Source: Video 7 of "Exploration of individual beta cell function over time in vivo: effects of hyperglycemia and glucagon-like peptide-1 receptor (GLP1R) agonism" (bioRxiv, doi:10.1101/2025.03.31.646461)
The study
The authors graft mouse pancreatic islets into the anterior chamber of the eye of living mice and film calcium in individual beta cells through the eye in repeated sessions, comparing control hosts with two models of type 2 diabetes and testing the GLP1R agonist Exendin-4.

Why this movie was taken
It is the third session (day 7, label "Day-7 CTR") on one control islet, in an anaesthetised wild-type host on regular chow; the first session was 21 weeks after grafting. Donor beta cells express the calcium sensor GCaMP6f (green, brighter when calcium rises). A subset of cells shows the red protein PA-mCherry (presumably the magenta here), used as landmarks to find the same plane again. Single panel, one confocal plane; the methods state 3 frames per second for 2D imaging. Blurred frames could be removed, so the clock may jump. The printed clock runs from 0 to 698.25 s. Scale bar 25 µm.

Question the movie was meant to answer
How does calcium in the beta cells of this islet change during the recording, when and where, and how does activity in different cells relate?

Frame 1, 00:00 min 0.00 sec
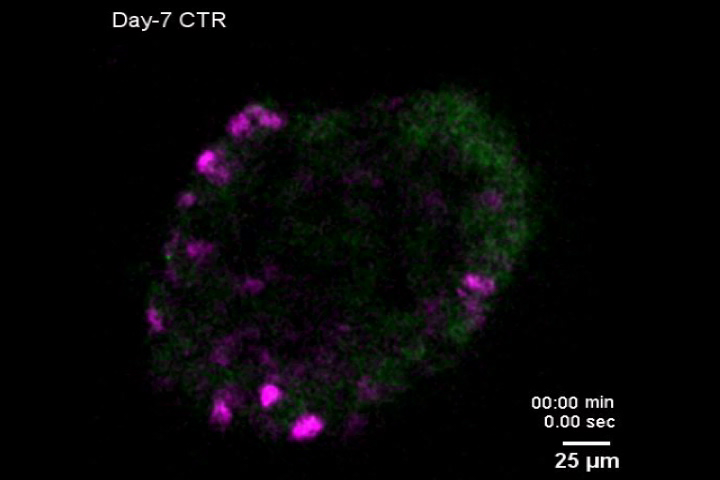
This is a mouse islet of about 200 µm, living in the eye of its host and fed by host blood. Its beta cells turn blood glucose into insulin release. Glucose metabolism raises ATP, which closes K-ATP channels. The membrane then depolarises, voltage-gated channels let calcium in, and the calcium drives granule exocytosis. In other islet work, gap junctions of connexin 36 pass this depolarisation between neighbours, so calcium can rise together or sweep across the islet as a wave. GCaMP6f reports those rises cell by cell, and the movie asks which beta cells fire, in what order, and how tightly they are coupled in a healthy host.

At this moment most beta cells appear to be between calcium rises, with GCaMP6f barely above background through the interior and much of the rim. A broad crescent of beta cells along one flank is moderately brighter, and no single cell stands out within it. That crescent could hold raised calcium, perhaps the start or tail of a regional event, or simply express more sensor or be better placed optically; one frame cannot decide. The PA-mCherry cells, brightest near the periphery, identify landmarks and say nothing about calcium. The dim core may partly reflect light lost in tissue, so it is weak evidence of silence.

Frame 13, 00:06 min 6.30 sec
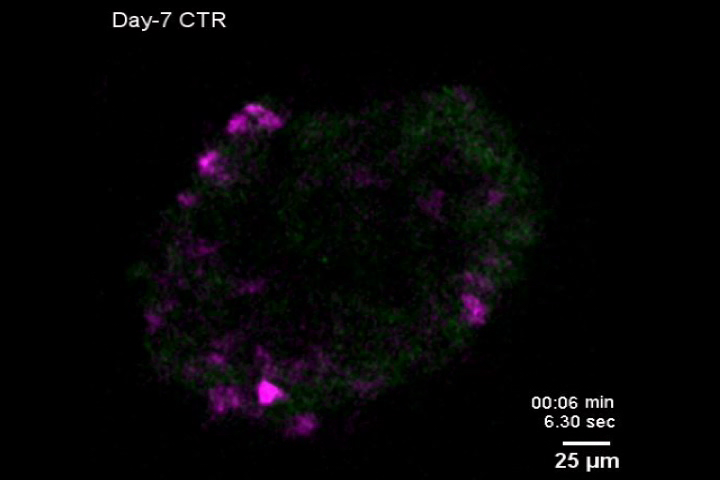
The beta cells of the bright crescent are probably coming down from a calcium rise, while the rest of the islet stays quiet. Their GCaMP6f signal has faded over about six seconds, most of it within the first few, and no neighbouring region brightens in turn, so no wave is spreading through this plane. The PA-mCherry landmarks, whose brightness should not follow calcium, also change shape and intensity, so the optical plane is shifting through the tissue and could cause some of the fading. Yet at about 4.5 s the landmark beside the crescent regains nearly its starting appearance while the crescent remains dimmer, which favours a real fall in calcium.

This makes the tail of a regional event more likely than the start that the first note left open. Underneath, voltage-gated channels have probably closed as the coupled cells repolarised, leaving pumps to return calcium to the ER and out of the cell.

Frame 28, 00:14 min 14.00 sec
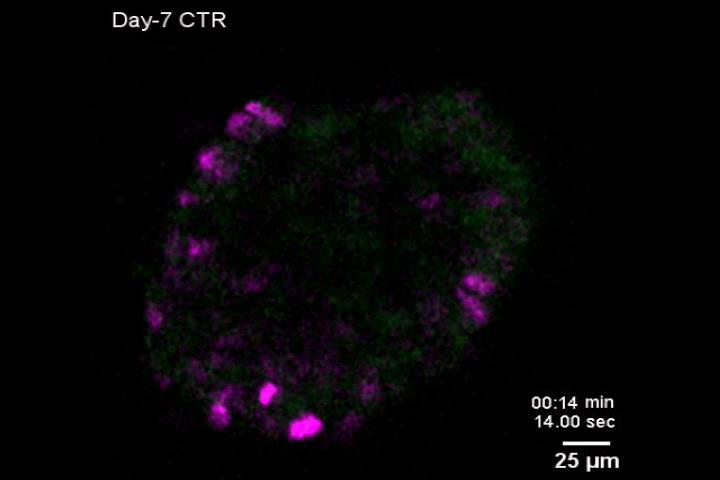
The beta cells stay in a quiet phase: over these eight seconds no cell or group shows a GCaMP6f rise that outlasts the flicker between frames. The crescent has stopped fading and remains slightly brighter than the rest of the islet. That leftover difference is therefore probably a matter of resting signal, sensor level or light path, and the fall seen earlier sat on top of it.

The large change in a PA-mCherry cell at the islet edge, faint at first and bright from about 7.7 s onward, reports tissue moving through the focal plane, probably with the host's breathing or pulse, and not calcium.

Underneath, enough K-ATP channels are probably open to hold the coupled cells below the threshold for calcium entry. In other in vivo islet work, beta-cell calcium pulses are separated by tens of seconds to minutes, so a pause this short is compatible with a healthy, oscillating islet and does not show that these cells are inactive.

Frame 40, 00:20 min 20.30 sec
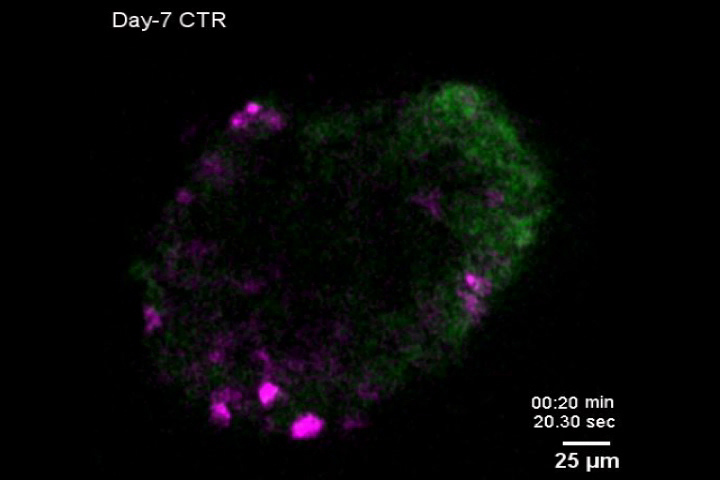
The beta cells of the crescent fire together: calcium is near rest at 17.15 s, yet GCaMP6f is clearly brighter across most of the crescent by 18.90 s and still high at 20.30 s. Tissue movement does not explain this. The PA-mCherry landmarks look much alike at 14.00 and 18.90 s, and again at 17.15 and 20.30 s, yet in each pair only the later moment shows bright GCaMP6f.

Probably the coupled cells crossed threshold almost at once and voltage-gated channels opened, with connexin 36 junctions keeping them in step. By 20.30 s a weaker rise reaches further along the same rim, past the paired landmark cells. This suggests spread into neighbours, though plane shift may contribute. The opposite flank and the core show no comparable rise, so the event remains regional.

A second rise in the same cells, roughly 15 s after the earlier decline, strengthens the reading that the opening brightness was a calcium event, and hints at repeated pulsing.

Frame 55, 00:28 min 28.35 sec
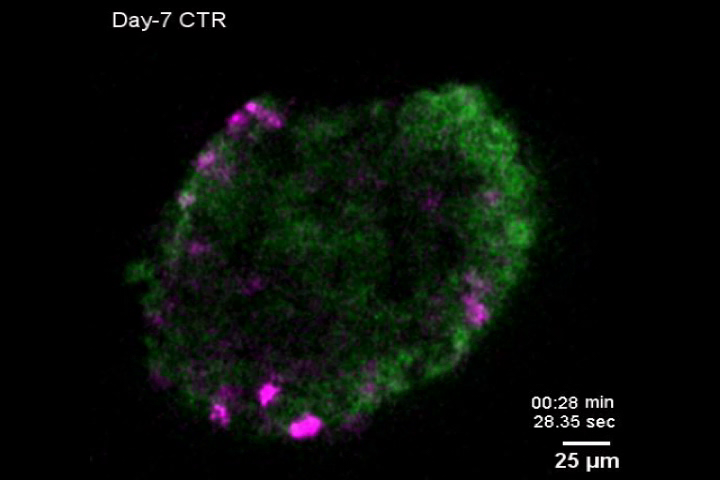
The calcium rise that began in the crescent has now recruited every region of the islet in this plane, so the event is no longer regional as it looked at 20.30 s. Crescent cells passed half of their rise at about 19.5 s. By 22.05 s GCaMP6f is already climbing in the far flank, the upper rim, the core and the lower rim, so excitation needed only about 2-3 s to cross the roughly 200 µm islet. The lower rim past the paired landmarks fills in last, becoming strong by 25.20-26.60 s, and the whole islet is near its peak at 28.35 s. A brief crescent dip near 23.45 s could come from plane shift. PA-mCherry landmarks look alike at 22.05, 26.60 and 28.35 s, so changing plane is a poor explanation for the spread.

A crossing speed on the order of 100 µm/s resembles calcium waves in mouse islet slices, which average about 80-90 µm/s (PMC3554663). Probably depolarisation passes through connexin 36 junctions into cells already close to threshold, while calcium entry keeps the crescent active. The core's response shows that its earlier darkness was at least partly low calcium and not only lost light.

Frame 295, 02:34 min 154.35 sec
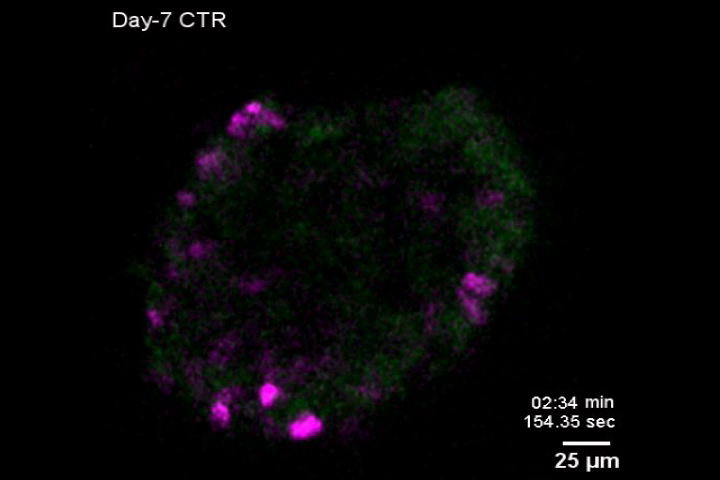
The islet settles into a regular rhythm of whole-islet calcium pulses. The first pulse falls by about 32 s, and four more follow, high from about 46 to 61, 76 to 88, 102 to 114 and 129 to 140 s, with onsets 25-30 s apart and GCaMP6f near rest between them. A cycle this regular suggests that each pulse leaves a recovery period, probably through K-ATP and other potassium channels, before the cells can reach threshold again.

The starting site changes. The crescent leads at about 45 and 75 s. A small rim group between the crescent and the nearest PA-mCherry cluster leads at 99 s and again at 126 s, when the crescent is still quiet; the crescent follows by 129.15 s and the lower rim by 130-132 s. Landmarks look alike at 126.00 and 129.15 s, so plane shift does not explain that onset. The small group is therefore a recurrent leader, though not the only one.

Termination also varies: here the crescent falls first, by 138.60 s, while the small group, far upper flank and lower rim are still raised until 140-142 s. By 143-154 s the islet rests.

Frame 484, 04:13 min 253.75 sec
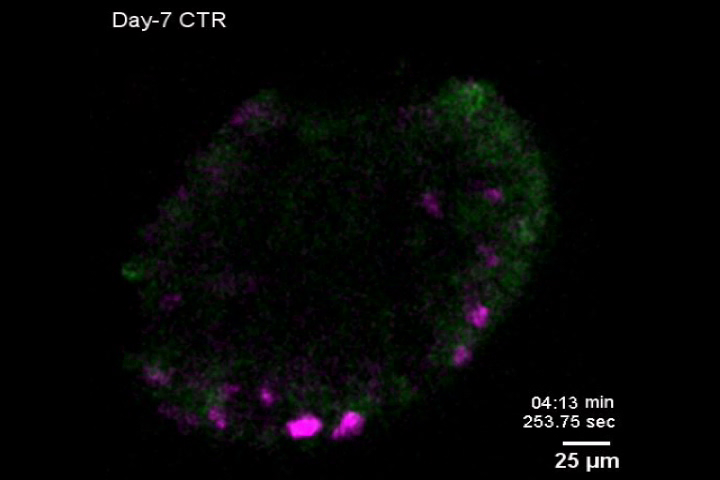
The islet misses one beat, then resumes its rhythm. After the previous onset at about 129 s the whole islet stays near rest until 183 s, a gap of about 55 s, or two normal cycles. At 157-159 s, when the next pulse was due, GCaMP6f rises modestly in the small upper rim group and fades by 160.65 s while the crescent stays quiet. This looks like an abortive start that failed to recruit coupled neighbours, although a plane shift contributes at 157.5 s; landmarks at 158.90 and 160.65 s match well.

Full pulses follow at about 184-195, 214-222 and 238-251 s. The upper end of the crescent starts the first, at 182.70 s. The small upper group and far flank start the second, at 212.80 s. In the third, a beta cell protruding from the far flank brightens at 234.85 s, then the rim beside the lower landmarks and the small group at 236.25 s, while most of the crescent is still low; nearly the whole rim is active by 239.40 s. Fast recruitment from different sites suggests strong electrical coupling, with the origin set by whichever cells reach threshold first.

The crescent recovers last in the third pulse: at 250.60 s it is still raised while other regions are near rest.

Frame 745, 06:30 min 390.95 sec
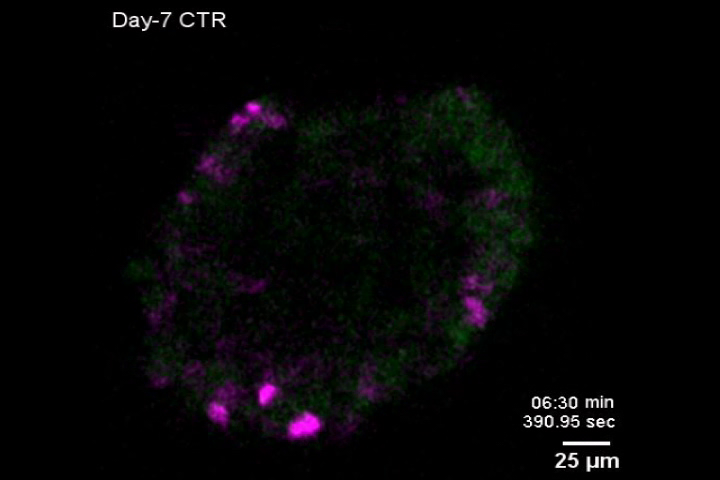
The islet fires three regular pulses, misses a second beat, and then fires again. GCaMP6f is high across the islet at about 264-276, 293-303 and 322-332 s, then stays near rest from about 338 to 375 s. Onset to onset this pause is again about 55 s, twice the usual cycle, which suggests that one opportunity to reach threshold failed while the underlying rhythm continued. No region shows a clear local rise during this pause.

The protruding beta cell brightens at 263.20 s, one sample before the rest of the islet in the first of these pulses; the crescent leads the third, at 321.30 s. It also leads the pulse after the pause: at 376.60 s GCaMP6f is high across the crescent while the core, lower rim and far flank are still low. These join by 378-382 s, the far flank only weakly. PA-mCherry landmarks match at 362.60, 376.60 and 390.95 s, so plane shift explains neither the rise nor the fall.

The crescent thus often leads without being an obligatory pacemaker, and the small upper group shows no head start here. The signal falls by 387.80 s and nears rest at 390.95 s. The crescent spends about 11 s above half height, as in most earlier pulses, suggesting that shared repolarisation, probably through potassium channels, ends each one.

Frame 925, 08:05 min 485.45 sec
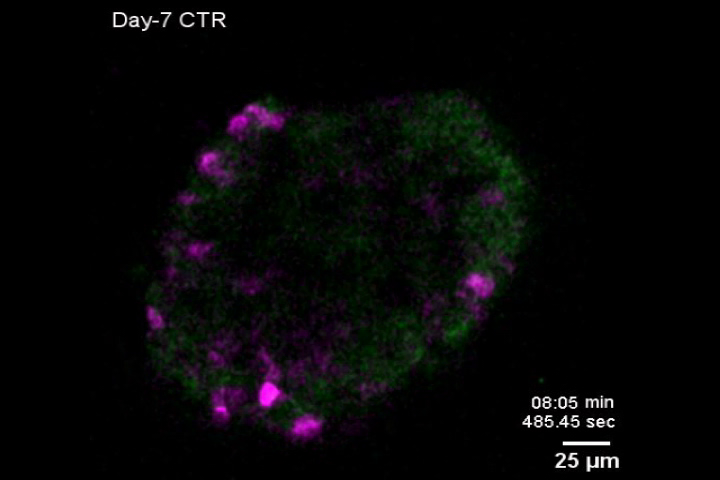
The islet keeps pulsing, now with the flank opposite the crescent taking the lead. After a nearly synchronous pulse at about 409-418 s, the far flank and adjoining upper rim light up first at 433.35 s, while the crescent is still low; the crescent joins by 435-436 s. The next pulse repeats this direction. GCaMP6f rises at the lower end of the far flank at 463.40 s, spreads along that flank, the upper rim and the core by 464.80 s, and reaches the crescent by 466.55 s. PA-mCherry landmarks look similar at 464.80, 474.25 and 477.40 s, so the sequence is not explained by plane shift.

Excitation therefore crossed roughly 200 µm in about 2-3 s, probably as depolarisation relayed through connexin 36 junctions. The far flank, which I had described as a weak responder, can evidently lead, so initiation moves among regions, perhaps with small differences in metabolism or recovery.

In both far-flank-led pulses the crescent also finishes last. It is still bright at 449-452 s and again at 477.40 s, when the far flank and core have already dimmed, and it nears rest by about 481 s. Cells that fire later thus also recover later, as expected of a wave that travels across the islet in both its rise and its fall.

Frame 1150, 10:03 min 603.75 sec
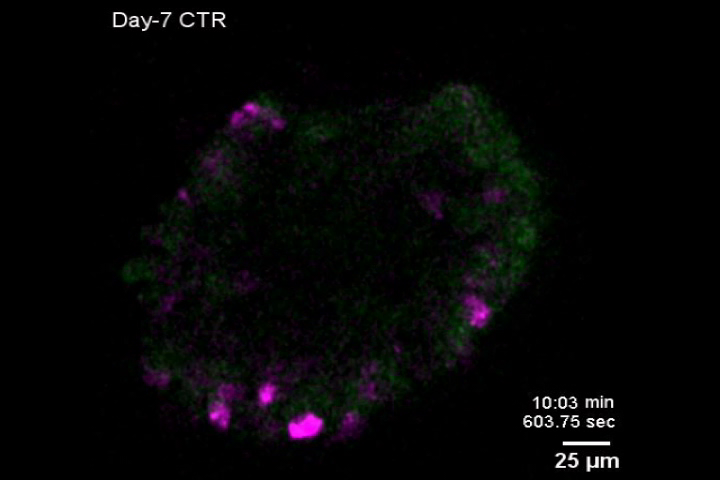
The islet continues its steady run of whole-islet pulses, at about 495-508, 525-537, 558-569 and 584-597 s, with onsets 27-33 s apart and rest between them. In the first three, most of the islet rises within one or two sampled moments, so no leader can be named with confidence, but such fast recruitment fits strong electrical coupling.

The last of these pulses starts in the crescent: beta cells are quiet at 578-582 s, and at 583.10 s GCaMP6f is raised in the crescent while the lower rim, far flank and core are still near rest. They join by 584.85 s. Even a beta cell protruding from the far flank brightens with the rest, which suggests it is coupled too. PA-mCherry landmarks match at 578.55, 592.55 and 603.75 s, so plane shift does not explain the pulse.

The plateau is shared through 594-596 s, including the core, and then nearly all regions fall together by 597.45 s, nearing rest by 600-604 s. Late crescent recovery is therefore not a fixed feature: when the pulse starts in the crescent, the rest of the islet catches up and repolarisation looks simultaneous at this sampling. The crescent spends about 13 s above half height.

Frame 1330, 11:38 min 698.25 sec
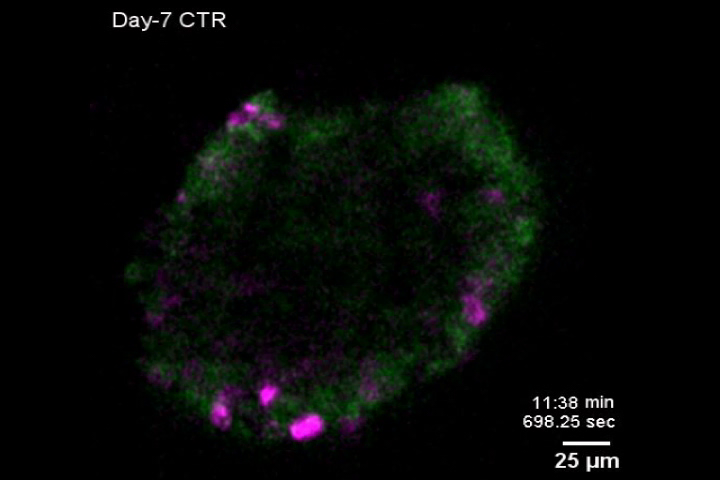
The islet fires four more pulses before the recording ends, at about 610-619, 632-644, 659-669 and 688-698 s, with onsets 24-28 s apart. The crescent signal at 669.90 s is the tail of the third, and the beta cells are quiet from 673 to 684 s.

The last pulse is shared but not in step. At 685-687 s the upper part of the far flank and its protruding beta cell brighten modestly while the crescent is still low, hinting at a start there. The crescent and the rest of the islet join by 688.80-690.20 s. By 691.95 s the far flank, upper rim and most of the core have fallen back, while the crescent and lower rim stay strongly active for about five seconds more. The side that fired early thus recovered early, and coupling does not force identical timing. Much of the far rim looks raised again at 695.10 s, although that plane differs.

Landmarks match at 691.95 and 698.25 s, so the crescent's steep fall is real, probably repolarisation and calcium clearance, after about 10 s above half height. The upper far flank is still mildly raised as the recording ends. Overall, this islet shows recurrent, coordinated pulses with shifting initiation sites.

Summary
The beta cells of this grafted islet convert glucose metabolism into membrane depolarisation, calcium entry and insulin release. K-ATP channels, voltage-gated calcium channels and connexin 36 junctions are known parts of this system from other work, but only calcium was measured here.

After the tail of an earlier event (0-6 s), the islet fired 23 whole-islet calcium pulses, from about 19 s to the end of the recording. Onsets were 24-33 s apart (mean 28 s), each pulse stayed above half height for about 10-14 s, and GCaMP6f returned to near rest between pulses. Twice, at about 142-183 s and 333-376 s, the islet paused for 55 s from onset to onset, close to two cycles, as if one beat had been missed. In the first pause a small upper rim group brightened briefly near 158 s without recruiting the rest. Films of the same islet on day 0 and day 1 also show recurrent whole-islet pulses, with some longer events on day 0. Coupled excitation and shared repolarisation probably set this rhythm.

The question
The movie answers the question at the level of regions. Calcium rises and falls in recurrent, islet-wide pulses, and all regions take part, including the dim core. Regional offsets are about 1-3 s across roughly 200 µm, consistent with a travelling wave on the order of 100 µm/s. The crescent led at about 19, 45, 75, 321, 376 and 583 s; the small upper group at 99 and 126 s; the upper group with the far flank at 213 s; the lower rim with the upper group at 236 s; and the far flank at 433, 464 and probably 686 s. In the remaining pulses the order was too close to call. Activity is therefore strongly coordinated, without one fixed pacemaker in this plane. PA-mCherry landmarks match across the main events, so plane shift is a poor explanation for them. Single-cell order and coupling strength remain unclear, because one moving plane was filmed and the offsets are close to the sampling used here.

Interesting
1. The starting site moves although the rhythm is fairly steady. Many regions may be near threshold, so small metabolic differences or recovery time choose the leader; light-sheet imaging of isolated islets likewise found wave leaders at the periphery that change identity between oscillations (PMC11820133). Alternatively, waves enter from a fixed pacemaker outside this plane. Shifting onset: fairly sure; cause: unsure. Fast volumetric imaging over many pulses would test this.

2. The crescent and lower rim usually recover after the far flank, upper rim and core, typically by 1-2 s and by about 5 s in the last pulse. The delay holds when each region is scaled to its own peak, so brightness alone does not explain it. It is largest when the far flank fires first, absent at 597 s when the crescent led, and reversed at 138-142 s, so recovery may partly follow the route of the wave. Moderately sure of the delay; unsure of the cause. A voltage sensor would separate late repolarisation from slow calcium clearance.

3. The missed beats suggest that the rhythm can continue when a pulse fails to spread. The brief rise of the small upper group near 158 s may be a leader that fired without recruiting its neighbours, perhaps because too few of them were near threshold. Pauses: sure; failed start: low confidence, from one small rise. Stimulating these cells optically at different phases of the cycle would test it.

